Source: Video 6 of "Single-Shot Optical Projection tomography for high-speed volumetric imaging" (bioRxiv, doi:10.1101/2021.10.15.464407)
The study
The authors build an optical projection tomography system that records 8 projection views at once on 4 cameras, without rotating the sample, and test it on moving samples. Volumes are computed from the 8 views with an iterative algorithm (TwIST).

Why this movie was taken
It tests the system on an unrestrained animal. A live 4-day-old wild-type zebrafish embryo, not anaesthetised, is in a water-filled tube wider than the imaged region (inner diameter 5 mm in the text, 1 cm in the caption), so it is free to enter or leave the field of view. Contrast is absorption of transmitted white light, with no fluorescent label; natural pigment provides contrast. Intensity is inverted: brighter means more absorption. Single panel: greyscale 3D rendering, with a box outlining the volume. One volume every 16 ms (62.5 per second), camera exposure 5 ms; clock upper left, 0 to 1264 ms. Playback is slowed about twofold. Scale bar lower left, probably 100 µm (the paper's related captions disagree).

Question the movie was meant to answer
How do the embryo's position, orientation and shape in 3D change over time, and how clearly is it reconstructed at each time point?

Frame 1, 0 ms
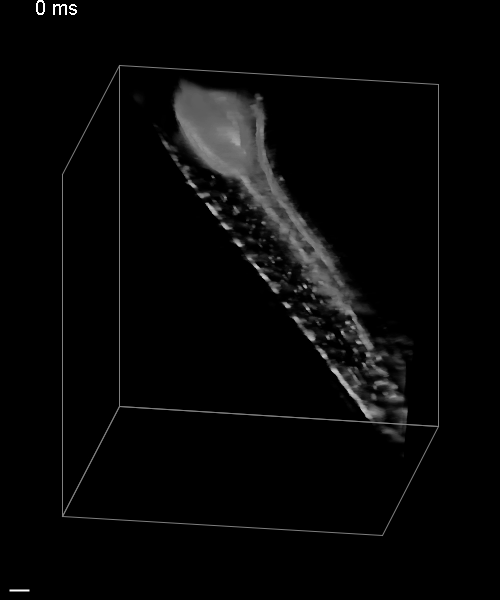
A 4-day-old zebrafish swims with segmented trunk muscle arranged around a stiff notochord. Spinal circuits contract the left and right myotomes alternately, sending bends toward the tail, while brainstem commands start, steer and stop each bout. At this age, larvae typically swim in short bouts separated by glides or rest, with tail beats of tens of hertz, so one volume every 16 ms should follow turns and displacement but catch only a few phases of each beat. Because this animal is awake and unrestrained, the movie tests whether its position, orientation and posture can be followed as it moves.

Contrast comes from light lost in the tissue. The muscle is nearly transparent and leaves a dark flank, while the beaded row along one edge is probably the dorsal melanophore stripe. The dense, smooth mass is probably the abdomen, with yolk and perhaps the swim bladder, and the band running back from it along the opposite edge is probably gut and yolk extension, making that side ventral.

The larva now lies obliquely with its trunk almost straight, its head beyond the volume and its tail cut off at the boundary. No strong bend is under way in the visible trunk, but one frame cannot separate rest from gliding.

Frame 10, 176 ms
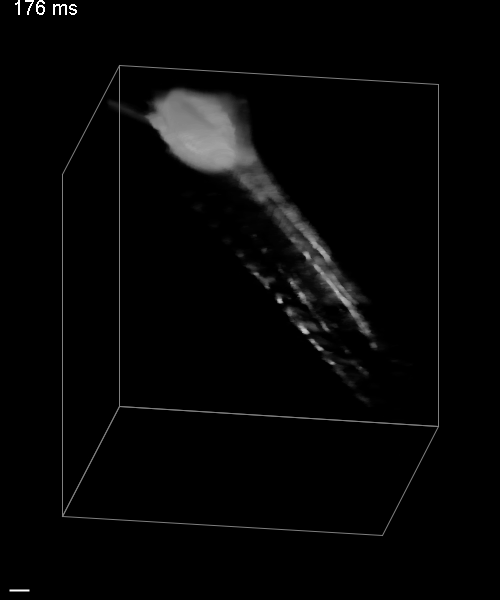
The larva drifts and slowly yaws for about 144 ms, then its state changes abruptly by 176 ms. At first the abdomen shifts about 70 µm toward the dorsal stripe while the rear trunk edges about 50 µm the other way, so the nearly straight body turns by about 5°. The ventral band separates into parallel lines, and the single dorsal row broadens, as a roll about the long axis would produce. With no travelling bend visible, passive gliding or drift is more likely than swimming, perhaps with small fin corrections. The separated lines suggest that the band includes ventral melanophore stripes along the gut and yolk extension.

By 176 ms the abdomen has become denser and smoother, the flank pigment has largely faded, and the tail no longer reaches the boundary in this view. A second rendering of the same volume (Supplemental Video 7) still shows the whole trunk, smeared, so neither pigment nor tail has gone. The larva is probably starting a bout, with motion during the 5 ms exposure blurring small melanophores, although the trunk is still nearly straight in both views. The faint new strand beside the abdomen could be a pectoral fin or an artefact.

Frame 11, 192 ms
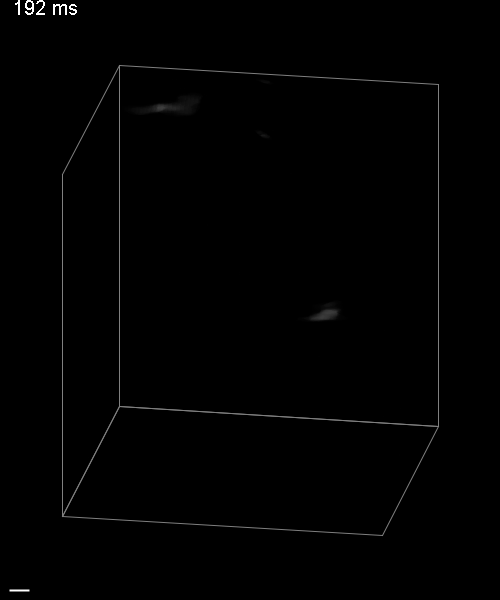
The larva has probably burst into movement too fast to follow, ending the slow glide. Within 16 ms almost the entire abdomen and trunk vanish from this view, leaving only a few faint patches, the larger two where the front of the abdomen and the mid-trunk had been. The weaker flank pigment at 176 ms fits the onset of this movement better than a slow roll.

The larva has not left the volume. A second rendering of the same time point (Supplemental Video 7) still shows a faint oblique trunk among crossing streaks. The eight views therefore probably captured a body that was swinging during the exposure and could not be combined into a coherent volume.

Strong contraction of the myotomes along one side is the likeliest source of such speed. In known escapes, a Mauthner neuron and related brainstem cells drive that contraction nearly synchronously, bending the body into a C within about 10 ms; routine turns also start with a one-sided bend. No bend or direction is visible here, so an escape is only a guess. The patches could be smeared tissue or artefacts, so they do not show the posture.

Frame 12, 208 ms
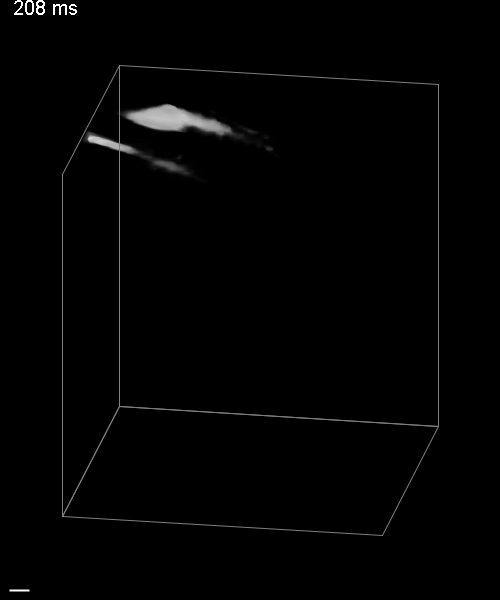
The larva is partway through a fast turn. A dense spindle, most likely the abdomen, reappears close to the front patch left at 192 ms, and its tapering trail runs at a much shallower angle than the earlier trunk. Another rendering of this time point (Supplemental Video 9) shows abdomen and gut forming one smooth arc, with the trunk now leaning the opposite way from 176 ms. The body has therefore both bent and swung within about 32 ms, too fast for drift and as expected from strong one-sided myotome contraction.

The separate rod beside the abdomen, cut off at the boundary, is best read as the dorsal melanophore stripe across a transparent flank, because the other rendering shows a single curved body with no second limb.

The arc is gentler than the tight C of a full escape, but the bend could have been stronger around 192 ms, when no posture was recovered. An escape and a vigorous routine turn therefore remain possible. The posterior trunk still fades out in this view, so its posture is only partly resolved.

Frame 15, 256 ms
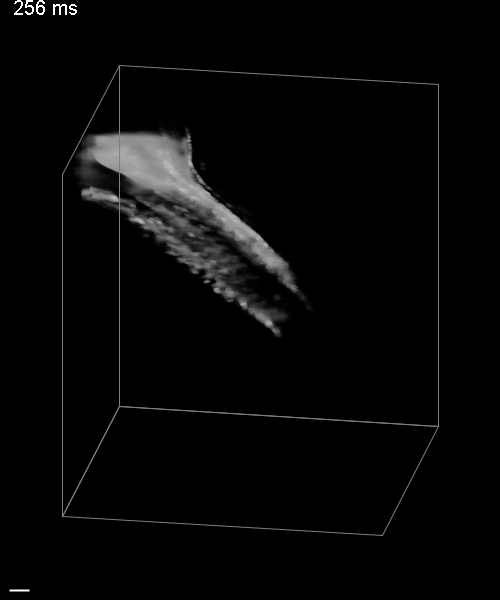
The larva completes a whole-body turn and then slows. At 224 ms the trunk reappears as a smooth arc, its front shallow and its rear much steeper. By 240 ms the trunk is straighter and shallower, and by 256 ms it has swung steeply again. Such reversals fit alternating left and right myotome contraction, with lateral bends seen obliquely, but body roll also contributes and three volumes cannot give a beat rate.

In this view the body ends only about 10° from its axis at 176 ms, because most of the turn lies in depth. Other renderings of the same volumes show it: the trunk axis has swung by roughly 55° (Supplemental Video 9), and by 240 ms the abdomen lies about 0.8 mm nearer the viewer while the tail has receded (Supplemental Video 7). Contraction of one side's myotomes, followed by a weaker counter-stroke, best explains this.

Melanophores smeared into oblique streaks at 240 ms resolve better by 256 ms, suggesting slower movement. The broader abdomen and newly visible flank pigment suggest that the turn includes some roll. The thin beaded strand behind the abdomen may be ventral melanophores. The tail remains unresolved.

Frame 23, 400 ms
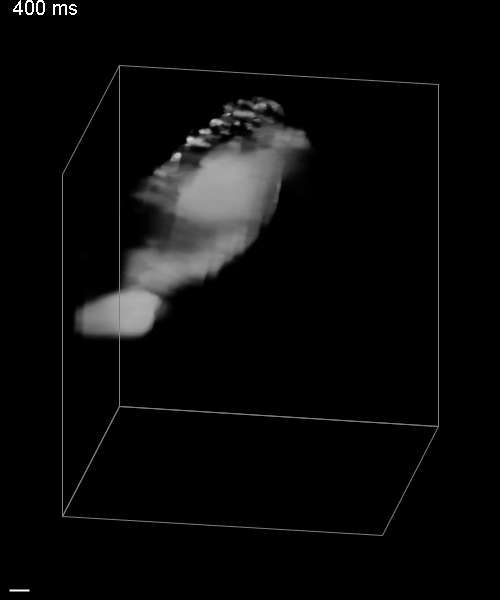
The larva finishes its first burst, glides for about 100 ms, then starts a second, more violent manoeuvre. At 272 ms the trunk still curves gently, but from 304 to 352 ms it holds nearly straight and the abdomen drifts only about 70 µm (1.5 mm/s if the bar is 100 µm), as expected when myotome contraction stops and water drag damps the motion. Individual flank melanophores become sharp, and the thin strand now follows the rear surface of the bulging abdomen, supporting ventral pigment over the yolk.

The trunk is still straight and sharp at 368 ms. By 384 ms the flank and dorsal stripe have vanished and the abdomen is compact and smooth, but it has not moved far. This resembles 176 ms, strengthening the reading that such loss marks the onset of fast movement. At 400 ms the body lies along a very different axis: its tail-to-head direction has swung by about 100° in this projection within 32 ms, too far for anything but a strong one-sided contraction, with some roll. The beaded cells are probably dorsal melanophores on the trunk and the central mass the abdomen. The dense mass at the boundary lies at the opposite end from the trunk, so it is probably the head, though smearing hides any eye.

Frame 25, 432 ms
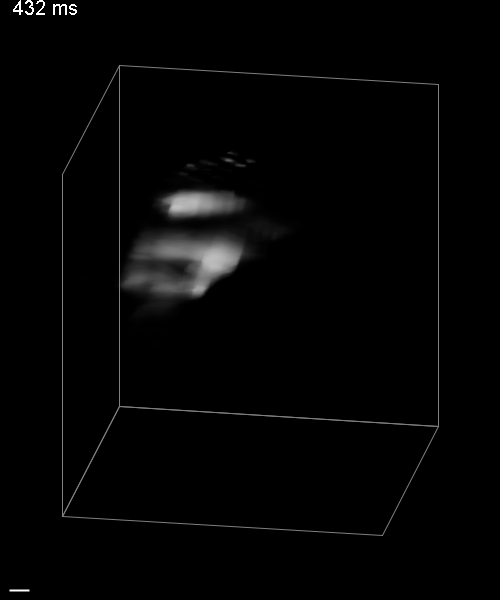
The larva is still in its second manoeuvre, and its body is strongly arched although this viewpoint hides it. At 416 ms the body lies along nearly the same axis as at 400 ms, so the large reorientation was not a one-frame artefact. Its abdomen is now denser and smoother and its melanophores are blurred, while the mass at the boundary has shrunk, suggesting that the front is moving relative to the trunk or leaving the volume.

By 432 ms the body breaks into a dense spindle and smeared bands, repeating the smoothing-then-loss sequence of 176 to 192 ms. Seen from another side (Supplemental Video 7), the same volumes show trunk and abdomen joined in an arch across the top of the field at 416 and 432 ms. The manoeuvre is therefore a strong bend, probably driven by contraction of one side's myotomes, and the fragments here are pieces of one smeared body, not an animal that has left. A few faint spots are probably melanophores. The dense bodies are most likely abdomen, though a smeared head is possible; its pose remains uncertain.

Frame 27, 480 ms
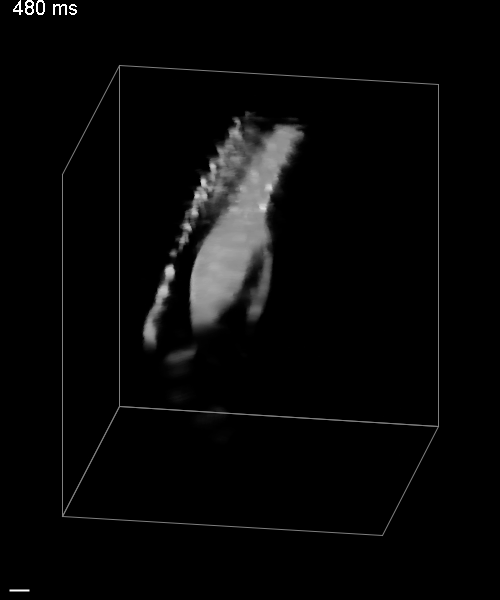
The larva comes out of its second manoeuvre nearly straight in this view, heading very differently from before, and moves head-first. The body now lies much more steeply than at 416 ms, and its tail-to-head direction is about 115° from that of the earlier glide. At 464 ms the broad abdomen reaches the rear boundary; by 480 ms it has advanced along the body axis and the narrower gut and posterior trunk have followed it in. The projected advance is about 0.25 mm in 16 ms, or roughly 15 mm/s if the bar is 100 µm. Alternating myotome contraction, coasting or straightening of the last bend could produce this. The rounded mass ahead, probably head or eye, fades, either because it leaves the volume or because it is poorly reconstructed.

Dorsal melanophores sharpen into separate beads by 480 ms, suggesting slower sideways motion, while the axis tilts and the abdomen narrows, probably from yaw plus roll. The ventral strand joins the abdomen at the rear and diverges forward, supporting pigment beneath translucent yolk over a pectoral fin, which would attach in front.

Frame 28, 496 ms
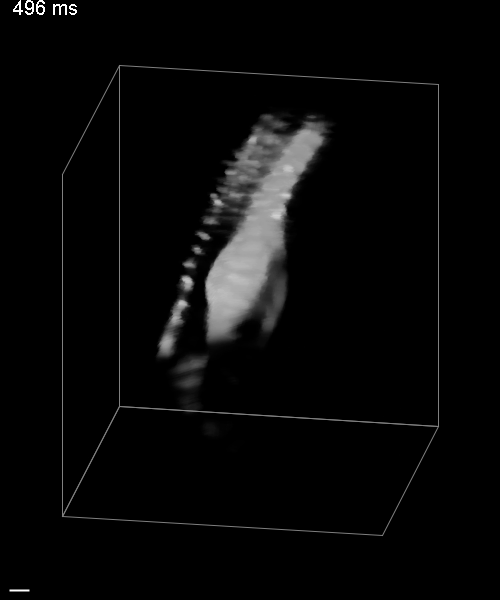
The larva has largely stopped advancing and now shifts sideways with its trunk still nearly straight, so the forward travel is probably giving way to a drag-damped glide. The abdomen, dorsal stripe and ventral pigment spots move together by about 90-100 µm (if the bar is 100 µm), roughly 6 mm/s and almost all across the body axis. With no bend passing along the trunk, this fits leftover slip or recoil better than a new stroke of the myotomes, although a weak stroke between volumes could be missed.

A slight roll probably widens the flank between stripe and gut. Its melanophores streak crosswise toward the tail, while several dorsal ones nearer the head separate clearly, so the rear may have been moving faster during the exposure. The ventral strand broadens and dims, fitting a yolk surface turned toward the viewer, but a moving pectoral fin is again possible.

Faint banded absorption strengthens ahead of the abdomen, so at least part of the head is probably still inside the volume.

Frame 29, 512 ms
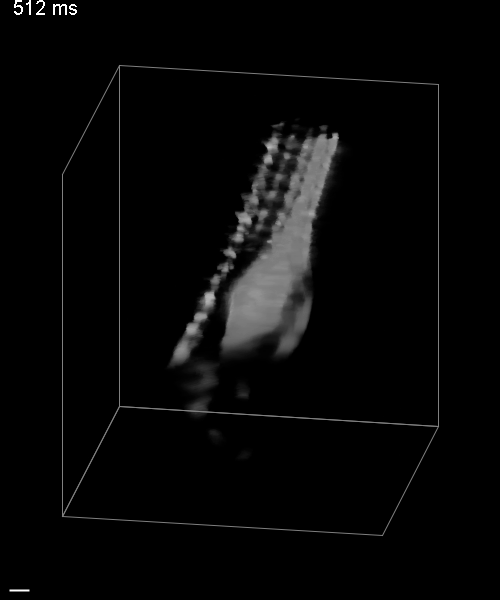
The larva keeps slipping sideways while a weak bend passes through its trunk. The abdomen moves about 110 µm, mostly across the body axis (7 mm/s if the bar is 100 µm). The mid-trunk moves farther, about 170 µm (10 mm/s), and the rear about 100-140 µm, so the dorsal stripe's gentle curve now leans slightly the other way and the gut behind the abdomen has swung closer to the abdomen's line. A weak contraction of one side's myotomes, or elastic recoil of the notochord and muscle after the last stroke, could produce this; roll may contribute.

Toward the tail, streaked pigment resolves into separate flank melanophores, some with angular outlines, and the gut band splits into parallel lines. The rear had therefore probably slowed by the time of this exposure, even though it covered more ground over the interval than before. The ventral strand becomes denser and curves around the abdomen's lower side, favouring yolk-surface pigment over a beating pectoral fin. The head remains only faint, fragmented patches, so its pose is unresolved.

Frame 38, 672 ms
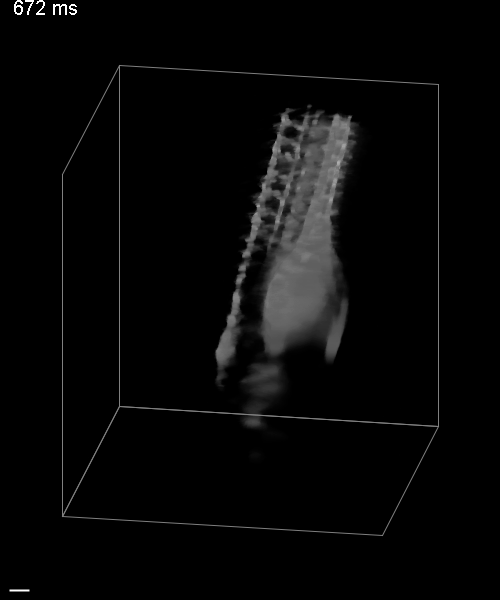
The larva has stopped active swimming and is settling into a glide. By 544 ms the rear trunk has carried on in the same direction by roughly 140 µm (if the bar is 100 µm) while the abdomen moves only about 60 µm, so the dorsal stripe straightens, as expected if the last bend relaxed. The body then turns slowly as one stiff piece: the abdomen and front trunk keep drifting sideways while the rear edges back about 100 µm the other way. The projected axis rotates about 11°, and the abdomen's drift falls from about 2 to 0.6 mm/s. With no travelling bend, residual momentum damped by water, or water flow, explains this better than myotome strokes.

A slow roll probably accompanies the turn, as the dorsal pigment opens into a ladder of rows and rungs beside a thin line that may be the lateral stripe. The rungs lie roughly 90 µm apart, about one myotome, but a segmental origin is a guess.

The ventral strand moves with the abdomen without beating, further favouring yolk pigment over an active pectoral fin. Faint tissue ahead persists, so the head is probably present but poorly captured near the field's edge.

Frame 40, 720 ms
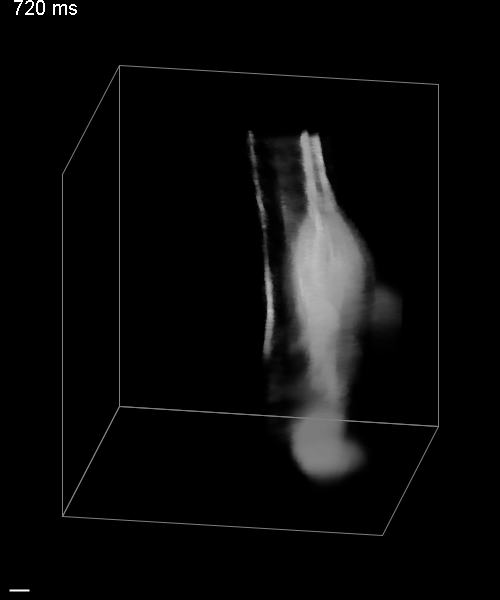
The larva ends its glide with a third burst, which appears to begin in the trunk. By 704 ms the rear trunk bends away from the line of the front half, and its melanophores smear into crosswise streaks while the abdomen and ventral strand barely move. Contraction of the myotomes on one side probably drives this stroke.

Within the next 16 ms the whole body reorients, and the dorsal melanophores merge into a smooth line, indicating fast motion along the body axis during the 5 ms exposure. The projected axis turns by only about 17° here, but by about 45° in another rendering of the same volumes (Supplemental Video 8). The body had been steeply tilted in depth, with the abdomen near the viewer and the trunk far behind, and is now much more level (Supplemental Video 7). The abdomen also shifts tailward by roughly 0.3 mm in projection, drawn in from the near boundary; this fits a swinging, bending body better than backward swimming.

A dense, lobed mass now lies ahead of the abdomen, probably the head with pigmented eyes, newly swung into the volume. The ventral strand is no longer distinct; the faint patch beside the abdomen could be a fin, curled tail or artefact.

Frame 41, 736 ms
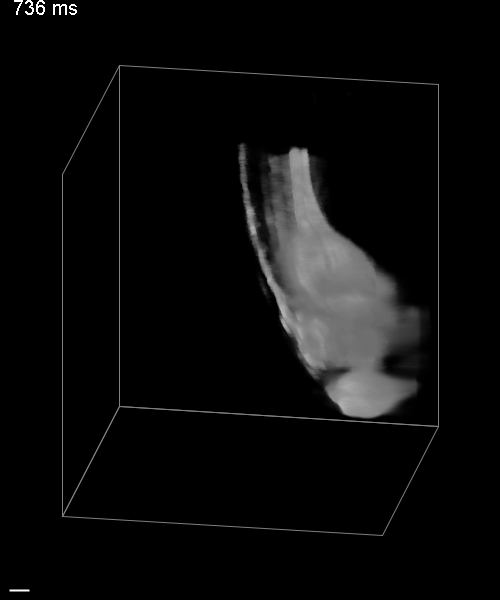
The larva is making a strong turning bend, with its front half swinging much farther than its rear. At 720 ms the trunk was nearly straight; by 736 ms the dorsal melanophore stripe curves smoothly, its front tilted about 30° from its rear. The probable head moves roughly 0.3 mm in this projection, but depth shown in another rendering (Supplemental Video 7) puts the front about 0.7 mm farther from the viewer than at 720 ms. Its true speed is therefore nearer 45-50 mm/s, while the visible rear trunk shifts far less.

Contraction of one side's myotomes against the notochord best explains this, the lateral bend being seen obliquely because it lies mostly in depth. The front turns the same way as it did between 704 and 720 ms, so one turn is continuing. The head also appears closer to the abdomen, because the front is foreshortened. Escape and routine turns can both begin with such a bend, and the hidden tail prevents a choice.

The dorsal pigment regains some texture and separate patches appear near the head, so motion along the axis has probably eased. The faint patch beside the abdomen persists, but its straight-cut edge leaves fin or artefact open.

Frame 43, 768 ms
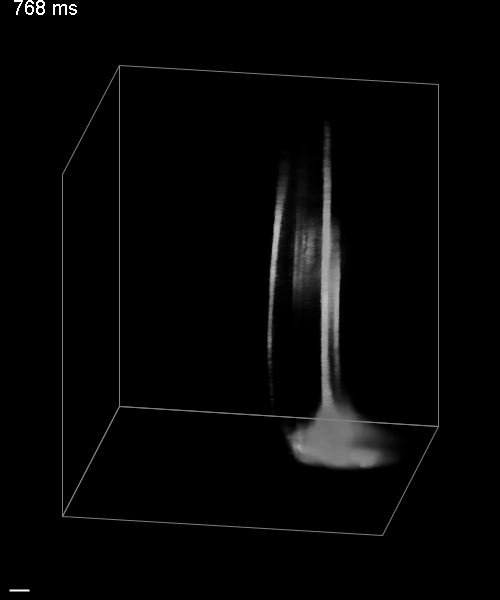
The larva slides forward into a sharp bend, its front half curling to one side while its trunk follows. The junction of abdomen and gut advances about 0.35 mm by 752 ms and roughly 0.55 mm more by 768 ms, so projected speed rises from about 22 to 34 mm/s if the bar is 100 µm. This acceleration points to active myotome contraction; a glide would slow.

From this viewpoint the trunk seems to straighten, with the dorsal stripe keeping only a shallow curve. Another rendering of the same volume (Supplemental Video 8) shows the opposite: by 768 ms the abdomen and front are folded roughly 80° from the trunk, forming a J near the lower boundary. The bend lies mostly in depth here, so the front looks like a fan of dense tissue at the end of two thin parallel lines, probably gut or yolk extension and ventral pigment. Strong, nearly synchronous contraction of one side's myotomes would produce such a fold.

Dorsal melanophores smear into a smooth line, as rapid travel along the trunk axis would produce. The front has therefore not simply swum out of the volume. The tail beat itself is not visible, and the bend alone does not separate an escape from a large routine turn.

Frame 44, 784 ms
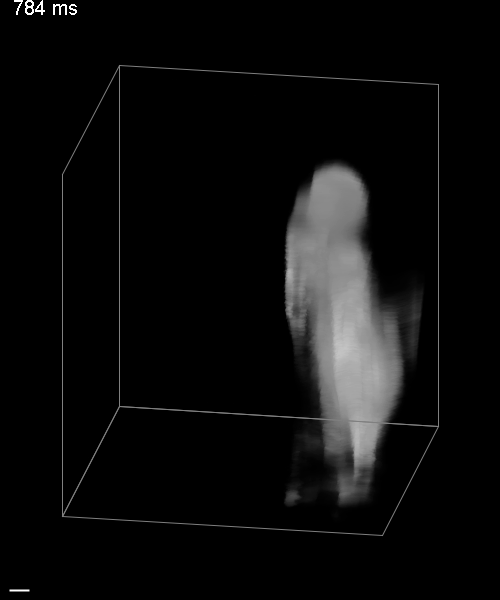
The larva whips its front half around, reversing its head and tail. A dense body about 1.6 mm long (if the bar is 100 µm) replaces the two-line trunk. It begins in a rounded knob about 0.3 mm wide, bulges behind it where an abdomen would lie, and tapers toward the boundary where the front had been. Another rendering (Supplemental Video 8) shows the whole shape inside the volume: a blunt, slightly hooked front end and a thin, curved tail at the opposite end. The knob is therefore probably the head, smeared, and not tissue cut by the field edge.

In that rendering the front has swung through about 90° since 768 ms and about 130° since 752 ms, continuing in one direction. The beaded streaks, probably dorsal melanophores, stay on the same side and the bulge faces the former ventral side; a lateral turn reverses head and tail but preserves those sides. Strong one-sided myotome contraction is the likeliest cause. In other work, a startled larva's C-bend can change its bearing by roughly 180° [PMC3281131], so the size of this turn fits an escape, but no stimulus is known and a large routine turn is possible.

The smooth interior suggests motion blur. The faint lateral sheet could be a pectoral fin or artefact.

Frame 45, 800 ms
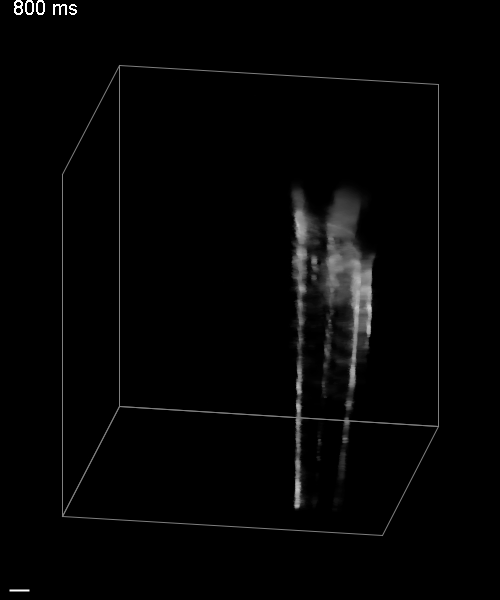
The larva has come out of its turn nearly straight and faces the opposite way to 752 ms. Dense tissue, probably the rear abdomen, lies at the end away from its former exit. From there the dorsal and ventral pigment lines narrow from about 0.28 to 0.20 mm apart (if the bar is 100 µm) toward that exit boundary, as a trunk tapers tailward. The dorsal stripe has kept its side, supporting a lateral head-to-tail reversal completed within about 50 ms, too fast for drift. In another rendering (Supplemental Video 8) the body axis has swung back by about 20° since 784 ms. This fits a counter-stroke by the opposite myotomes or elastic recoil; in startled larvae a strong counter-bend likewise partly reverses the first turn [PMC3281131].

Separate beads return in the dorsal stripe and in a thin middle row, probably lateral-stripe melanophores, so motion has eased, though the smoother ventral line may still be smeared lengthwise.

The large dense front end of 784 ms is gone, so the head has probably advanced beyond or near the field edge. The short strip outside the ventral line is probably yolk-surface pigment, but a fin remains possible.

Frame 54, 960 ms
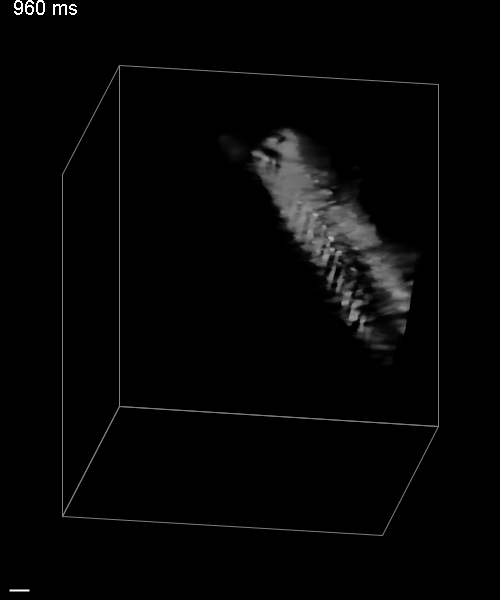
The larva swims out of its turn with at least two more, weaker bends, then coasts while slowly rolling and yawing. By 832 ms the body has advanced about 0.2-0.3 mm away from its former exit (6-10 mm/s if the bar is 100 µm). The thin trunk trails behind the abdomen, supporting the reversed heading. At 848 ms the dorsal stripe bends so that its front tilts about 15-20° from its rear; it is straighter at 880 ms and bends again, by about 25°, at 896 ms. Alternating or repeated one-sided myotome contraction probably drives these strokes, seen obliquely as the body rolls, but sampling every 16 ms or more cannot give the beat rate. From about 928 ms the trunk turns nearly as one piece, its projected axis ending about 35° from that at 800 ms, so drag and leftover rotation probably dominate.

The roll opens the single dorsal line into a broad field of melanophores, while the ventral mass, probably yolk and gut, is cut by the volume's edge. Oblique pigment rows lie roughly 80 µm apart, modestly strengthening a segmental origin, though eight-view reconstruction can streak cells. The patchy front end may include the head, but no eye is identifiable.

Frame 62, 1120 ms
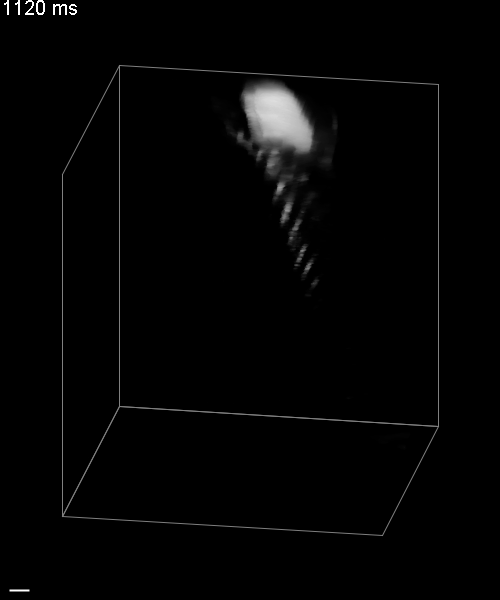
The larva keeps gliding until at least 1104 ms, then starts another stroke that reorients it within 16 ms. During the glide its dorsal pigment row turns by only about 10° and the trunk stays straight, as expected if drag and residual rotation dominate. The ventral tissue fades while flank melanophores stand out, probably because the body rolls and the abdomen moves partly behind the trunk or out of the volume.

By 1120 ms the dorsal row has swung back by about 20° in this projection, and the trunk by about 50° in another rendering of the same volumes (Supplemental Video 7), too fast for drift. Myotomes on one side have therefore probably contracted, although no bend is resolved. A dense mass about 0.4 mm long (if the bar is 100 µm) now lies at the front end: probably the head with a pigmented eye, but a smeared abdomen would look similar. The rear trunk fades out in this view; the other rendering shows it continuing nearly straight toward the opposite boundary. The pigment rungs survive the turn about 110 µm apart, but they are oblique and reconstruction may still exaggerate them.

